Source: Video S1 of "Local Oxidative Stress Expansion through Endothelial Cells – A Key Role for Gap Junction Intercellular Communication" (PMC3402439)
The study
The authors use a steered 755 nm laser and the photosensitizer WST11, which generates oxygen radicals inside illuminated cells, to impose an oxidative insult on a small, defined region of a cultured endothelial monolayer. They then follow cells inside and outside that region with fluorescent probes.

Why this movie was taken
It is part of the basic description of the response to the insult. The cells are parental bEnd.3 (mouse brain endothelial line), incubated with 20 µmol/L WST11 and two viability probes. Green is calcein-AM green, retained by cells with intact membranes; red is propidium iodide, present in the medium throughout, which stains nuclei of cells whose membrane has lost integrity. The two channels are overlaid, in pseudo-colour, in a single panel. The white 300×300 µm square marks the illuminated area (about 5 min of illumination, finished just before filming). Widefield time-lapse fluorescence; the printed clock runs from 0.0 to 20.0 h after illumination, with 41 frames, so about 0.5 h apart if evenly spaced. Scale bar 100 µm.

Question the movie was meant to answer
How does the viability of cells inside and outside the illuminated square change, if at all, over the hours after illumination?

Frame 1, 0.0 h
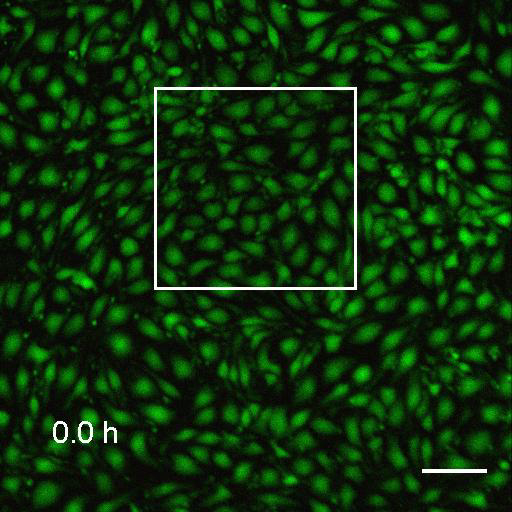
This monolayer of bEnd.3 mouse brain endothelial cells models the lining of a vessel, where neighbouring cells, held by junctions, form a barrier and exchange signals. Each living cell's esterases cleave calcein-AM into charged calcein, which an intact plasma membrane traps. Propidium iodide stays in the medium until a membrane fails, then enters and binds nucleic acids in the nucleus. All the cells were incubated with WST11, but only those in the square received the 755 nm light that makes it generate oxygen radicals. The experiment therefore asks whether damaged cells die, how quickly, and whether death stays within the square or reaches unilluminated neighbours.

Just after illumination, essentially every cell still holds its membrane barrier: calcein fills densely packed, oval to spindle-shaped cells on both sides of the border, and no propidium-stained nuclei are evident. Any lethal injury has not yet progressed to membrane rupture. Cells in the square do hold somewhat dimmer calcein than most outside, notably those to its right, although they keep similar shapes and spacing. This may be an early mark of the insult, through radical oxidation of the dye, slight leakage or reduced esterase activity, but uneven loading or illumination could contribute, and there is no pre-illumination frame for comparison.

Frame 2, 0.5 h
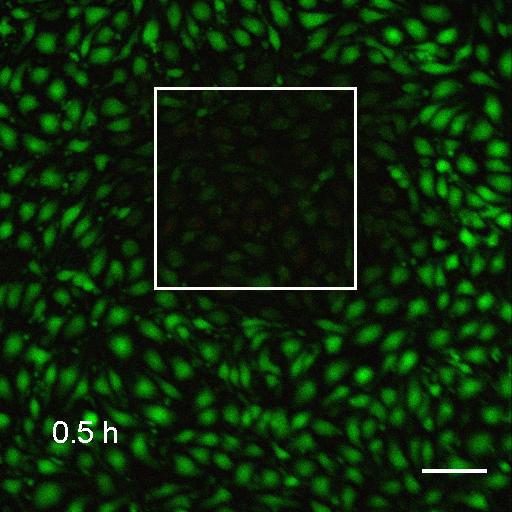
Illuminated cells are losing their membrane barrier within the first half hour. Nearly every cell in the square has lost most of its calcein, while faint propidium is appearing in scattered nuclei. The two dyes are similar in size, so calcein leaking out as propidium enters fits a plasma membrane made permeable, probably by lipid peroxidation. The weak propidium suggests that permeability is recent or partial; radical bleaching of calcein or its export could add to the loss. The fading cells largely keep their positions, so they have not detached.

The change does not stop at the border. Cells in a rim several tens of micrometres wide around the square have also dimmed, and a few nuclei just to its right may be taking up propidium, whereas distant cells stay bright. This could be a bystander effect, with injury signals or gap-junctional coupling reaching neighbours, but scattered or spilled light is not excluded. The selective loss makes early damage the likelier reading of the dimness at 0.0 h.

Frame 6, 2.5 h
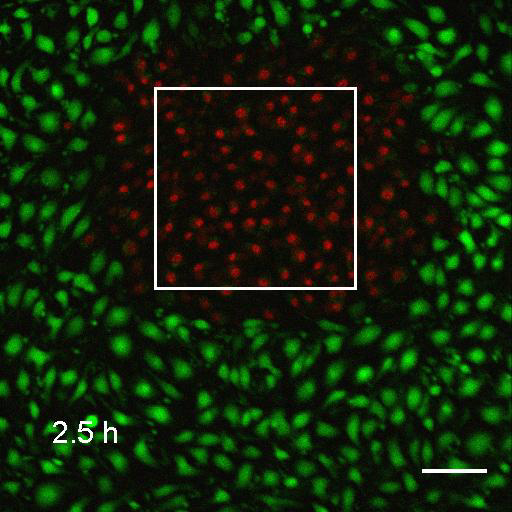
Membrane failure is now widespread in the square, and death has clearly crossed into unilluminated neighbours. Inside, propidium becomes distinct in many nuclei by 1.0 h and strengthens through 2.5 h as residual calcein disappears, so permeability is lasting rather than a resealed leak. The dead cells' nuclei stay in place without obvious fragmentation, which fits a necrosis-like end but does not exclude other death routes.

Outside, cells follow the same sequence later. Some just to the right that held bright calcein at 0.5 h fade over the next hour or so, and weaker propidium follows, reaching roughly 100 µm from the border there but only about half as far below. To the left and above, stained nuclei form a rim about 50-70 µm wide, with an isolated death about 100 µm out on the left. The tentative propidium-positive nuclei seen on the right earlier are confirmed. This outward delay favours bystander death, perhaps through hydrogen peroxide or junctional signals, since singlet oxygen and hydroxyl radicals travel less than a micrometre or so in cells. A lower dose from scattered or off-centre light could also give delayed, lopsided death. Most distant cells keep their calcein.

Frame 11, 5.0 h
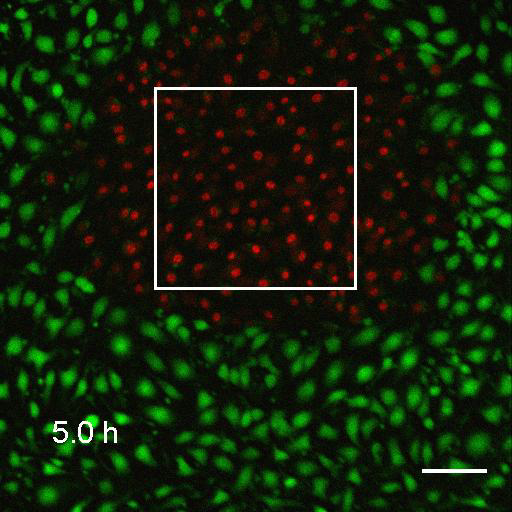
Death is still spreading through unilluminated endothelium on three sides, cell by cell and more slowly than before. Above the square most cells that were calcein-bright at 2.5 h fade, leaving only a few, and propidium reaches nuclei about 110 µm out, close to the edge of the field. On the right, several cells that held bright calcein at 2.5 h fade by about 3.5-4.0 h, and propidium then appears in nuclei there, now reaching roughly 150 µm. On the left, stained nuclei are scattered out to a similar distance, while the lower border barely moves and stained nuclei there stay within about 50 µm.

The advancing edge is ragged: a few calcein-bright cells survive beside dead neighbours on both the left and right. Cells therefore probably differ in antioxidant capacity, junctional coupling or dose received. Continued recruitment hours after the light ended fits a relayed or self-sustaining injury signal, but slow death after weak stray light would also weaken with distance and remain lopsided.

Inside the square, the dead nuclei keep their propidium and largely their positions. No calcein-positive cells have moved in, so repair of the gap is not yet visible.

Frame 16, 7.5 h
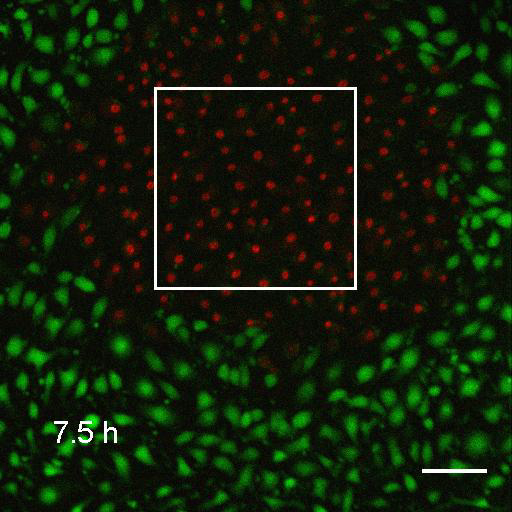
Death keeps recruiting unilluminated endothelium seven hours after the light ended, and it now advances most clearly to the left and below. To the left, several calcein-bright cells fade and faint propidium reaches nuclei roughly 190-200 µm from the square. Above, the last few bright cells fade and the dead zone runs to the edge of the field. Below, the border that had barely moved gives way, with weak propidium about 90-120 µm out. The right side gains little beyond its lower corner.

Individual cells near that corner dim first and show propidium roughly 1-1.5 h later, so each still passes through the same leak-then-stain sequence. The shifting direction makes one fixed off-centre light spill a less complete explanation and favours a relayed signal, though slow death after a low dose remains possible.

Resistance varies: one elongated survivor on the left is now fading while the one beside it stays bright, and another on the right still holds calcein beside dead neighbours.

Inside the square, the strongly stained nuclei stay put, but the weaker, diffuse propidium patches between them clear. Those patches may have been stained cytoplasmic RNA that degraded or leaked away. No living cells have entered the square.

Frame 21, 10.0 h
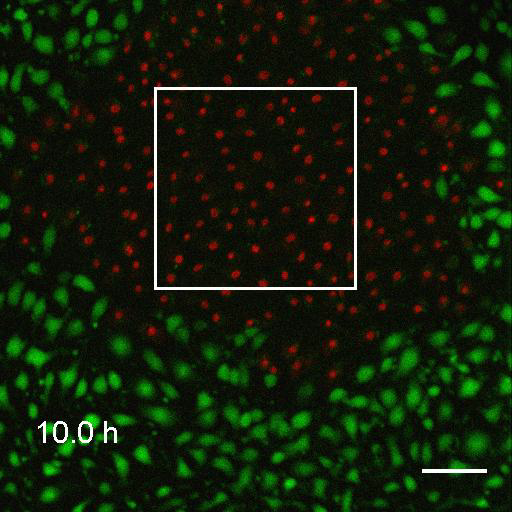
Bystander death continues, but much of this interval goes to completing deaths already under way. Below the square, the dim cells of 7.5 h lose their calcein and their nuclei take up clear propidium, now roughly 125 µm out, while a cell just beyond begins to fade. The fading elongated survivor on the left has also lost its calcein, leaving only faint propidium in its place, although the elongated cell beside it is still bright.

The right side, which had stalled, is advancing again and gains the most stained nuclei. Cells there fade in turn, new propidium reaches about 160 µm beyond the lower corner, and one cell nearby loses most of its calcein only in the last half hour. An isolated propidium-positive nucleus about 215 µm out on the right, among bright cells, could be a distant bystander or background death. At the upper left, a few more cells empty and stain.

The lower left border barely moves, and one survivor on the right still holds calcein. This patchiness fits a weakening signal meeting cells of differing resistance, though delayed low-dose death remains possible. Living cells have not entered the dead zone.

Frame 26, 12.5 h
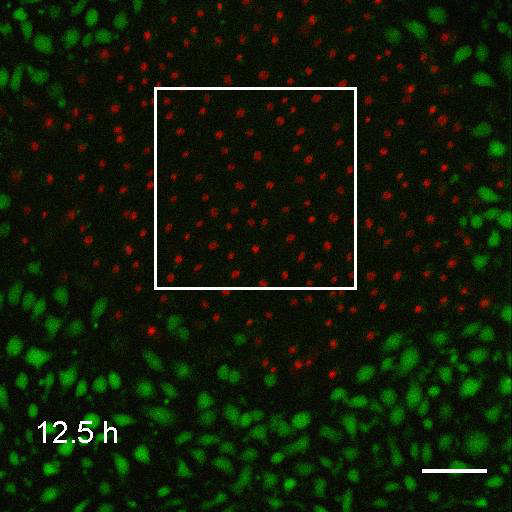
Bystander death is still recruiting unilluminated endothelium more than ten hours after the light, in similar numbers on the left, on the right and below. Toward the upper right several calcein-bright cells empty and new nuclei stain with propidium, about 150 µm beyond the corner; on the right and left, calcein loss now reaches roughly 200-220 µm. Below, a group roughly 70-100 µm from the square loses most of its calcein. The isolated stained nucleus on the right now has a dying neighbour, so it may have been part of the spread.

The tempo varies between cells. A cell below the lower left corner drains over about 2 h, probably by slow leakage, whereas one nearby stays bright until 11.5 h and is nearly empty by 12.0 h, suggesting abrupt membrane failure. The long-lived survivor on the right finally fades, and so does the remaining elongated cell on the left, so their resistance was delay, not escape.

Yet a pair about 50 µm below the square keeps its calcein while cells much farther away die, so distance alone does not set when a cell fails. Most of the more distant lower monolayer stays alive, and no living cells enter the dead zone.

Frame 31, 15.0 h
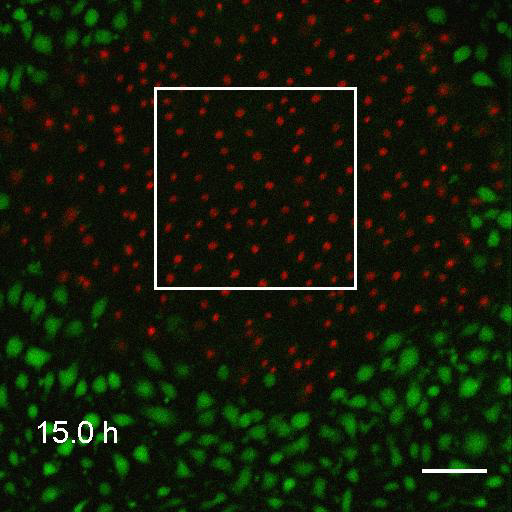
Bystander death is slowing, with fewer cells newly losing calcein than in the previous interval, but it still claims unilluminated endothelium 15 h after the light. The largest gain in stained nuclei is below the square, where about six more take up propidium, one of them about 150 µm out. The pair about 50 µm below the square, so far spared, is now almost empty.

At the upper right, two neighbouring cells lose their calcein and nuclei there take up propidium. On the right, one cell is nearly empty by 13.5 h and its propidium is still faint at 15.0 h. Its bright neighbour, about 210 µm from the square, drains gradually between 13.5 and 14.5 h, so the slow-leak pattern still holds this far out.

A small cluster on the right mostly stays calcein-bright beside dead cells, though one member begins to fade. The upper left and the more distant lower monolayer change little. This fits a waning signal meeting more resistant cells, though delayed low-dose death remains possible. No living cells enter the dead zone.

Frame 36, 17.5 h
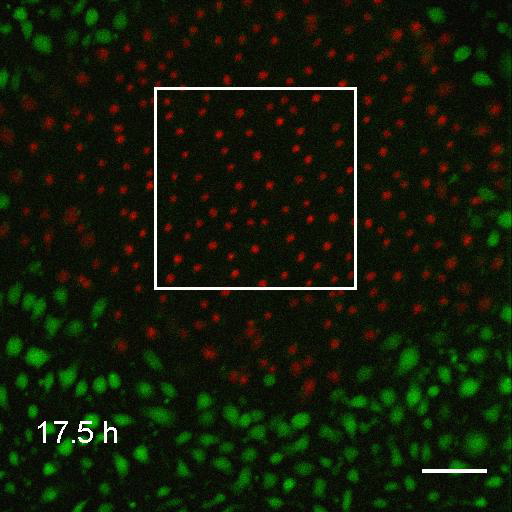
Bystander death has not stopped: a fresh front of membrane failure is opening below and to the right of the square. Several cells there, about 95-180 µm from the corner, hold calcein until about 16-16.5 h, then dim together without clear propidium, the early leak stage. On the right, the "resistant" cluster also breaks up; some members fade while two stay bright. A few upper-left cells fade too.

Earlier leakers complete the sequence. The pair below the square is empty, with propidium nearby, and further nuclei stain at the upper right.

From about 16.5 h, many bystander nuclei become broader and paler, most clearly far from the square, while those in the square stay compact. Their total propidium does not fall, so the stained DNA is spread out rather than lost. Late nuclear swelling or loosening of chromatin could explain this, as could dead cells lifting out of focus; living cells do not blur to match, so a general focus shift is unlikely to be the whole cause. One cell below stays bright beside dead neighbours, and no living cells enter the dead zone.

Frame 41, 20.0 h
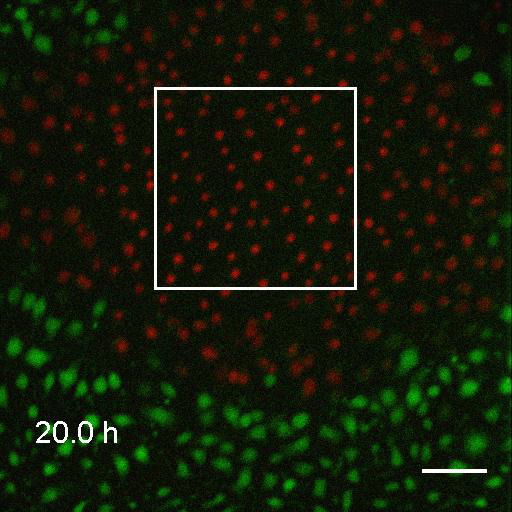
Bystander death is still claiming unilluminated endothelium when filming ends, and it picks up again: about 20 cells lose calcein in these 2.5 h, roughly twice as many as in the previous interval, now scattered around the far edges of the dead zone. Below and left of the square, one cell about 105 µm out and another about 150 µm out drain gradually. At the lower right, the cells that dimmed together empty further, with faint propidium now near some of them. Cells at the upper right and upper left also fade, and the last two bright cells of the right-hand cluster dim late, without clear propidium yet, so their resistance again looks like delay. Bystander nuclei go on broadening.

One bright cell below persists beside dead neighbours, and most of the lower monolayer stays alive. These survivors have dimmed slowly, by about a quarter since 2.5 h, so gradual dye loss or mild general toxicity may add to the late fading but cannot explain the sharp dead zone.

Overall, cells in the square lost membrane integrity within hours, while death outside spread raggedly to the limits of the field above and to the left (about 230 µm), almost as far to the right, and about 150 µm below. A relayed injury signal, perhaps peroxide or junctional, fits best, but this movie cannot identify it or fully exclude stray light. No living cells repopulate the square.

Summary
This endothelial monolayer turns a local oxidative insult into death well beyond the illuminated cells. Calcein marks cells with intact membranes, and propidium reports membrane failure. At 0.0 h nearly all cells held calcein, slightly dimmer in the square. By 0.5 h most illuminated cells had lost it, and by 2.5 h propidium marked nuclei throughout the square. About 60 stained nuclei remain there to the end, matching the number of calcein cells at the start.

Unilluminated neighbours followed, usually losing calcein about an hour before their nuclei stained. Death had reached about 100 µm to the right by 2.5 h but only about half as far below. It then advanced raggedly, filling the field above by 7.5 h, reaching 200 µm or more to the left and right by 12.5 h and roughly 150 µm below by 15-20 h. Losses slowed until about 17.5 h, then rose again, while most of the lower monolayer survived to 20.0 h.

The long delays and shifting direction favour a relayed signal, probably involving peroxide or junctions, although delayed death from stray light remains possible. In coupled cancer cells, blocking connexin channels reduces bystander death after focal photodynamic injury [PMC4496347]. No living cells repopulated the dead zone.

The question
The movie clearly answers how viability changed. Inside the square, essentially all cells lost membrane integrity: calcein had mostly gone by 0.5 h, and propidium was widespread by 2.5 h. Outside, viability also fell, later and progressively. The 2.5, 10.0, 15.0 and 20.0 h frames show the dead area expanding well past the border, unevenly by direction and between neighbours; on the left and above it meets the edge of the field, so its full extent is not seen. Distant survivors, especially below, argue against general toxicity or dye loss as the main cause, although their calcein also dims slowly. The movie does not identify the death pathway or what carries death outward, and without an unilluminated or light-only control it cannot fully exclude scattered light.

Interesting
1. The spread slows: about 100 µm on the right in 2.5 h, then roughly another 100 µm over ten hours. To the left, right and above, cells within about 50 µm lose calcein almost as early as the square, which stray light could explain; more distant ones take hours. Losses fall from over 90 cells in the first 2.5 h to about 10 between 15 and 17.5 h, then roughly double. The slowing is clear; the late rise is smaller and may include general dye loss. Catalase, gap-junction blockers, or WST11-free neighbours beside loaded cells would help separate the causes.

2. Neighbours differ greatly in survival time. One cell below stays bright at 20.0 h beside stained nuclei, while several apparent survivors die late. Antioxidant capacity, coupling or WST11 uptake may vary. The variation is clear; its basis is a guess. Tracking cells with glutathione or peroxide sensors and measuring coupling could test it.

3. Living border cells do not enter the dead zone within 20 h. Persisting dead cells may block migration, or survivors may be impaired. The absence is clear, but 20 h may be too short. Longer imaging, and comparison with a scratch wound or with dead cells removed, would test this.

